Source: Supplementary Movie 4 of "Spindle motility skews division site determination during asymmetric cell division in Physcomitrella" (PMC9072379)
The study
The authors examine what TPX2, a conserved microtubule-associated protein, does during cell division in the moss Physcomitrium patens (Physcomitrella). They film dividing cells in young gametophores (leafy shoots), which divide without a preprophase band, in control and TPX2-deficient lines.

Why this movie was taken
Other movies cover the first division of the gametophore initial; this one follows later divisions. Both panels show the mutant line TPX2-5 HM1 (TPX2-1 to -4 carry frameshifts and TPX2-5 expression is strongly reduced); there is no control panel. Left: a second division. Right: a later division. Microtubules (mCherry-tubulin) and chromosomes (red fluorescent histone H2B) are labelled in the same colour, shown in grey, so they differ only by shape and brightness. A cyan line, where drawn, is the authors' mark of the spindle axis. Each frame is the best focal plane of a z-stack (20 µm, 2.5 µm steps), taken every 5 min; the printed clock runs from 0 to 145 min. The right panel is black in the last frame. Scale bar 10 µm.

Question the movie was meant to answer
In later divisions of this mutant, where does the spindle lie, how is it oriented, and does either change over time?

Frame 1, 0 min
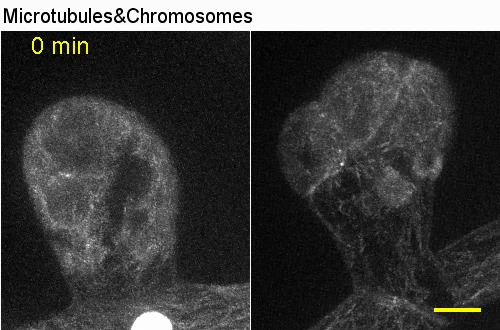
These are young Physcomitrella gametophores, buds of a few cells growing from a protonemal filament. Before division, microtubules normally gather around the nucleus. They then build a bipolar spindle that aligns and separates the chromosomes, and later a phragmoplast, which lays down the cell plate between the daughter nuclei. With no preprophase band to mark the cortex in advance, spindle position and orientation matter greatly for where the new wall forms. In other systems TPX2 promotes microtubule assembly around chromosomes and activates Aurora kinase. The movie asks whether spindles in this TPX2-depleted line hold their place and axis; without a control panel, it cannot by itself assign any behaviour to TPX2 loss.

Neither bud has a recognisable spindle or condensed chromosomes yet, and no axis is marked. The younger bud should hold two cells, though their shared wall is not resolved. Along one flank, tubulin outlines a rounded body about 10 µm across, probably an interphase nucleus; the opposite side is more vacuolated. The older bud is already partitioned into several cells. Beneath its upper cells, the vacuolated basal cell holds a compact, brighter body near its apical end, probably its nucleus, with fine microtubule strands running through the cytoplasm; it could be approaching mitosis, but this frame cannot settle that.

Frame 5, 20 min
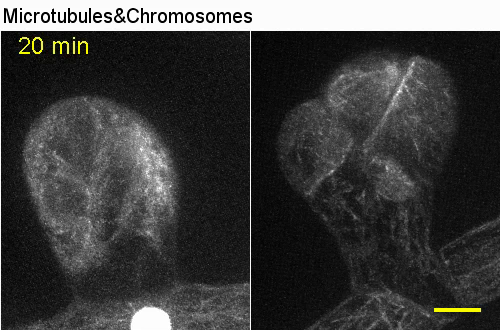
Both buds are still before spindle assembly, but in each one cell is building up microtubules. In the younger bud, tubulin signal along the more vacuolated flank builds from about 5 min and is roughly 60% higher by 20 min, while the region around the nucleus-like body on the opposite flank stays constant. By 15 min it includes bright strands that seem to converge near the upper flank, and at 20 min it is a dense, broader mesh, while the neighbouring dark, probably vacuolar space narrows and is crossed by strands. New nucleation or bundling before mitosis could do this. Moss bud cells are known to form a cytoplasmic microtubule cloud on one side of the nucleus before division, and disrupting it disturbs the spindle's initial axis (PMC7961494). A shift of the chosen focal plane toward the cortex could contribute. A faint line running down from the apex between the two regions is a candidate for the first division wall.

In the older bud, the probable basal nucleus stays near the apical end of its cell. One upper cell gains bright strands beneath its outer surface and near the apex from about 5 min, while its neighbour across the long shared wall dims slightly. Microtubules also sharpen along that wall, probably as cortical arrays lining it.

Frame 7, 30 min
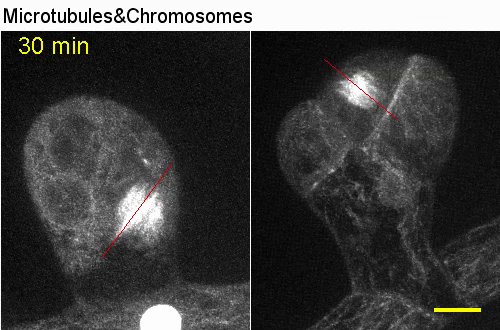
Both buds have entered mitosis: dispersed microtubules have given way to a compact spindle between 25 and 30 min, probably around nuclear envelope breakdown. In the younger bud, the flank mesh drew together basally by 25 min; by 30 min most of it has disappeared as the bright spindle appears there. This favours the mesh being a prophase array over a focus shift alone, with tubulin probably redistributed into the spindle. Chromosomes cannot be separated from microtubules in the saturated signal, so metaphase is not established.

The older bud divides in an upper cell, where microtubules had thickened by 25 min; the basal cell I suspected remains undivided, its probable nucleus intact.

The authors' first axis marks give a starting reference. The younger spindle lies obliquely, toward the base of its cell. The older one lies near the outer apical surface, its axis roughly perpendicular to the neighbouring wall. Depleted TPX2 has not prevented spindle assembly; movement cannot yet be judged.

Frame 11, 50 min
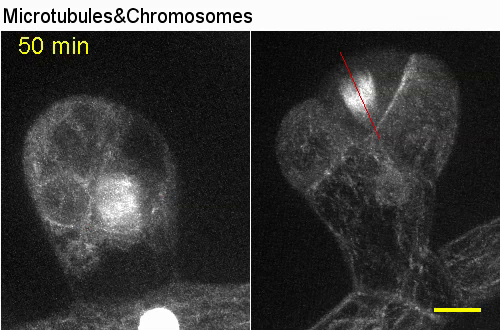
Both spindles turn as bodies inside their cells, while the surrounding cells keep their positions, so this is not whole-bud drift. In the younger bud, the marked axis swings by roughly 60° from 30 to 45 min, fastest in the last step, passing from oblique to nearly transverse to the bud. That spindle also wanders: it dips about 2.5 µm toward the base by 35 min and comes back by 45 min, while moving about 4 µm inward from the outer flank, and nearly 5 µm by 50 min. By then it is dimmer, broader across its former axis, and has no marked axis: it may be leaving mitosis or have tilted out of the focal plane, but no separated chromosome sets are visible.

The older spindle shifts only about 2 µm, toward the base, but turns about 25°, mostly between 35 and 45 min, going from nearly perpendicular to the neighbouring wall to clearly oblique. It still shows no anaphase.

Bipolarity evidently survives without a stable anchorage. Imbalanced pulling or pushing through microtubules or actin could drive the turning, but neither force is visible here. Earlier work on moss buds found that TPX2 keeps the spindle central along the apical-basal axis, and that disrupting actin compensates for its loss (PMC7961494), so actin is a plausible source.

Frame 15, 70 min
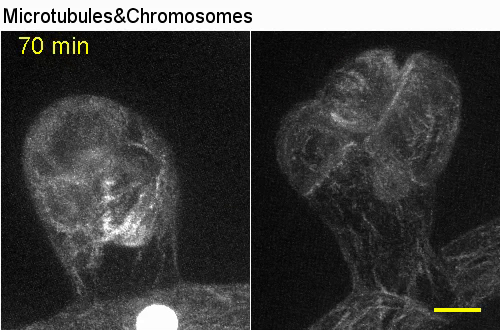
Both cells have probably left mitosis and begun cytokinesis, replacing compact spindles with broader arrays that look like phragmoplasts. In the younger bud, the rounded mass resolves into oblique bundles by 55 min. By 65-70 min short microtubules form a comb on the side facing the neighbouring cell, joined to a dense basal patch and to strands near the outer flank. At 70 min these frame a dimmer centre, as a ring-shaped phragmoplast would when seen obliquely. The comb alone would suggest a longitudinal plane, fitting the last, nearly transverse spindle axis, but an oblique ring leaves the plane's tilt open, so the link between rotation and the new wall cannot yet be tested.

The older spindle becomes a compact, jagged mass about 9-10 µm across at 55 min, then dims and spreads into curved arrays about 13-14 µm across by 70 min. It grows in both directions within the focal plane, whereas a disc seen edge-on would lengthen in only one. The phragmoplast is therefore probably seen obliquely or nearly face-on, implying that the spindle, marked as lying in the focal plane at 50 min, tipped further before or during anaphase. Cytoplasmic tubulin signal returns as the array spreads, consistent with microtubule redistribution.

Neither cell shows clearly separated chromosome sets or a completed cell plate, so final division planes remain provisional.

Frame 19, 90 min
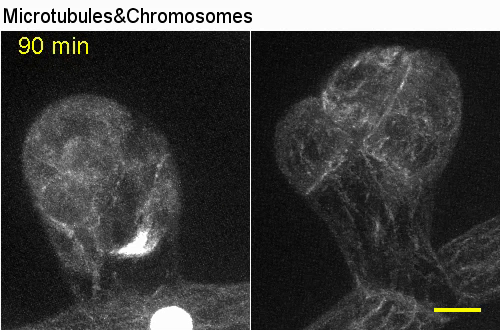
Both cells appear to be finishing cytokinesis by expanding their phragmoplasts centrifugally: microtubules clear from the middle, where plate has presumably formed, and persist at the margin that is still growing.

In the older bud, the dividing upper cell shows this best. At 75-80 min short microtubules fringe a tubulin-poor centre, and the ring, now about 17-19 µm across, nearly fills the cell's outline. Such a ring means the new plate faces the viewer more than it stands on edge, so the wall itself need not appear as a line here. By 85 min microtubules are strongest at the outer flank, and by 90 min they have largely given way to a looser network, probably because the margin has reached the parental wall, though a focus change may contribute.

The younger cell expands unevenly. Its comb fades by 80 min, probably where the margin has met the wall shared with the neighbouring cell, while the basal patch condenses into a bright crescent that persists at 90 min, suggesting that the basal side finishes last. A thin line now runs from this crescent up along the outer flank; it could be part of the new plate or another edge of the obliquely viewed ring.

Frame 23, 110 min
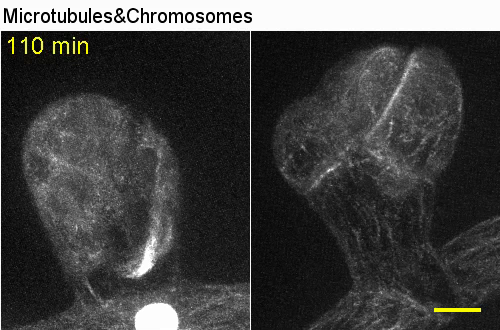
The younger cell is still in cytokinesis, its phragmoplast extending toward the parental wall on the basal side. The basal edge of the bright crescent advances about 4-5 µm, and by 110 min the crescent tilts from lying across the cell toward running lengthwise. The line above it becomes more continuous, probably as plate and associated microtubules accumulate behind the growing margin, or where cytoplasm lines the vacuole. The forked array at 100 and 110 min suggests an obliquely viewed, curved edge. The strip between this line and the outer flank is only about 5-6 µm wide, too narrow in this plane for a nucleus of the 10 µm size seen in the neighbouring cell, so the line is poor evidence by itself for a separate outer daughter.

The older cell shows no phragmoplast and appears to have returned to interphase. Microtubules strengthen along the boundary with its neighbour, while at 105-110 min an arc outlines a rounded region near the apex, possibly a daughter nucleus or cytoplasm around a vacuole. With the plate probably facing the viewer, no new wall line is expected here. In the neighbouring upper cell a branched microtubule focus appears at 105 min and is gone by 110 min, as crossing cortical strands might do. Neither panel resolves daughter nuclei.

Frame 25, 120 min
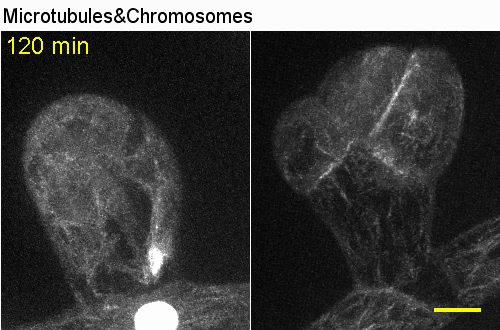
The younger cell is in late cytokinesis: its phragmoplast is shrinking to a last active patch as the plate nears the basal wall. The crescent's inward-curving tail disappears and its apical part dims, while the basal tip moves only about 1 µm, so the array mostly contracts rather than advances. This probably reflects microtubules disassembling where the plate is finished and persisting where it has yet to fuse. The trailing line is now nearly straight and longitudinal, bordered on its inner side by a dark, probably vacuolar space, so it could equally be plate or cytoplasm pressed against the vacuole. A focus change could alter the patch's shape, and where the daughters are divided remains open.

The older bud remains in interphase. In the upper cell next to the divided one, microtubules form a small aster-like focus and curved strands at 120 min. A similar focus came and went within 5 min at 105 min, so crossing cortical strands explain it better than a lasting organising centre. The arc near the apex has faded, so it was not a lasting boundary.

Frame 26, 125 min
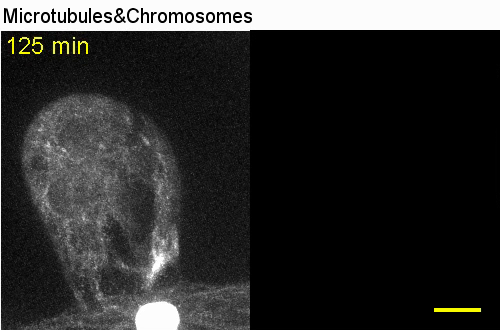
The younger cell is still finishing cytokinesis. Its last phragmoplast patch loosens from a compact, saturated body at 120 min into a dimmer, fan-shaped array, with a bright oblique streak at its basal end and finer microtubules reaching the outer flank. This probably reflects phragmoplast microtubules disassembling or spreading as the plate nears the parental wall, but the cytoplasm and vacuolar spaces look different too, so a change of focal plane probably contributes.

The array now ends along a slanted edge from the basal tip to the outer flank, with a dark space beneath. If that edge marks the plate, the new wall meets the outer flank obliquely above the base of the bud; it could also be the edge of the cytoplasm above a vacuole. Fusion is not resolved.

The older bud's record ends at 120 min, so its blank panel says nothing about the cells.

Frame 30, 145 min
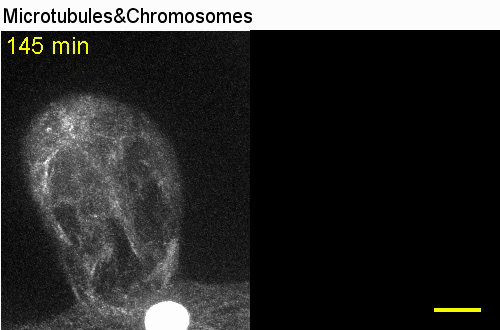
The younger cell's phragmoplast disassembles over about 20 min, which fits completion of cytokinesis. The saturated streak is gone by 130 min, and the remaining patch becomes a broad wedge, then a thin band against the outer basal flank by 140 min, with only a dim remnant at 145 min.

Meanwhile the neighbouring, undivided cell changes. Its rounded body, probably the nucleus and now about 12 µm across, has been there since before the division and so is not a new daughter nucleus; it now lies about 4 µm nearer the apex than at 125 min. From 130 min tubulin strengthens on the apical side of this body and along the flank beside it, by roughly 45% near the apex by 145 min. This could be an interphase network re-forming, a prophase-like microtubule cloud, or partly a change of focal plane.

The slanted basal boundary persists to 140 min and then blurs, fitting a wall that meets the outer flank obliquely. The longitudinal line breaks up and shifts, so it may be cytoplasm bordering a vacuole rather than new plate; the daughters' outlines stay unresolved.

Overall, both spindles assembled off-centre and rotated before cytokinesis, and the younger also travelled inward. Whether TPX2 loss causes this requires controls.

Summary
These moss buds divide without a preprophase band, so the spindle's position and axis at anaphase, and later phragmoplast guidance, help set where each new wall forms. In the younger bud, microtubules gathered along one flank from about 5 min, while the neighbouring cell stayed unchanged, and drew together basally by 25 min. In the older bud, they built up in an upper cell over the same period. Both cells had compact spindles by 30 min, so strongly reduced TPX2 did not prevent spindle assembly here. The spindles then turned until about 45 min, and the younger also moved inward. Between about 50 and 70 min, broader phragmoplast-like arrays replaced them. The older cell's became a ring 17-19 µm across by 75-80 min, seen obliquely or nearly face-on, and probably reached the parental wall near 90 min, after which interphase networks returned. The younger cell's basal patch was still bright at 120 min and largely gone by 145 min. Chromosome separation and completed plates were never resolved, so anaphase timing and final wall positions remain provisional.

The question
The movie answers this partly. Spindle position and rotation are reasonably clear. Both spindles lay off-centre at 30 min: the younger toward the base and outer flank, the older near the outer apical surface. From 30 to 45 min the younger axis swung roughly 60°, from oblique to nearly transverse. That spindle moved about 4 µm inward, dipping about 2.5 µm toward the base on the way and returning. The older axis turned about 25° within the focal plane with a shift of only about 2 µm, and its ring-shaped phragmoplast suggests a further tilt out of that plane after 50 min. Surrounding cells stayed put, which argues against whole-bud drift. One division per panel, single focal planes and 5-min sampling limit the measurements, and tilt could distort the angles. In a companion film of a control bud's first division, the one control spindle turned only about 10° in 15 min, but that is a different division. Without matched controls, the movie cannot attribute this instability to TPX2 loss.

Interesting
1. The younger cell's flank array drew together where the spindle then appeared (15-30 min). Prophase microtubules might bias spindle position before any later movement. Confidence is moderate: the steady signal in the neighbouring cell supports a real local build-up, but focus shifts may contribute. Full z-stacks and local microtubule depolymerisation in prophase would test this.

2. Cytokinesis looked much longer in the younger cell, whose basal patch outlasted the older cell's phragmoplast by at least 30 min; in the companion control's first division, phragmoplast signal lasted about 35-40 min. An off-centre phragmoplast may reach one wall early and have farther to grow elsewhere, or cell size may matter. I am fairly sure of the persistence, but not of its cause. A plate-membrane dye, with many cells and controls, would relate expansion distance to duration.

3. From 130 to 145 min, tubulin strengthened on the apical side of the probable nucleus in the younger bud's undivided cell, by roughly 45%, and that nucleus lay nearer the apex. It could be a prophase-like microtubule cloud before that cell's own division, or a focus change. Confidence is low. Longer imaging with full z-stacks and a separately coloured nuclear label would distinguish these.

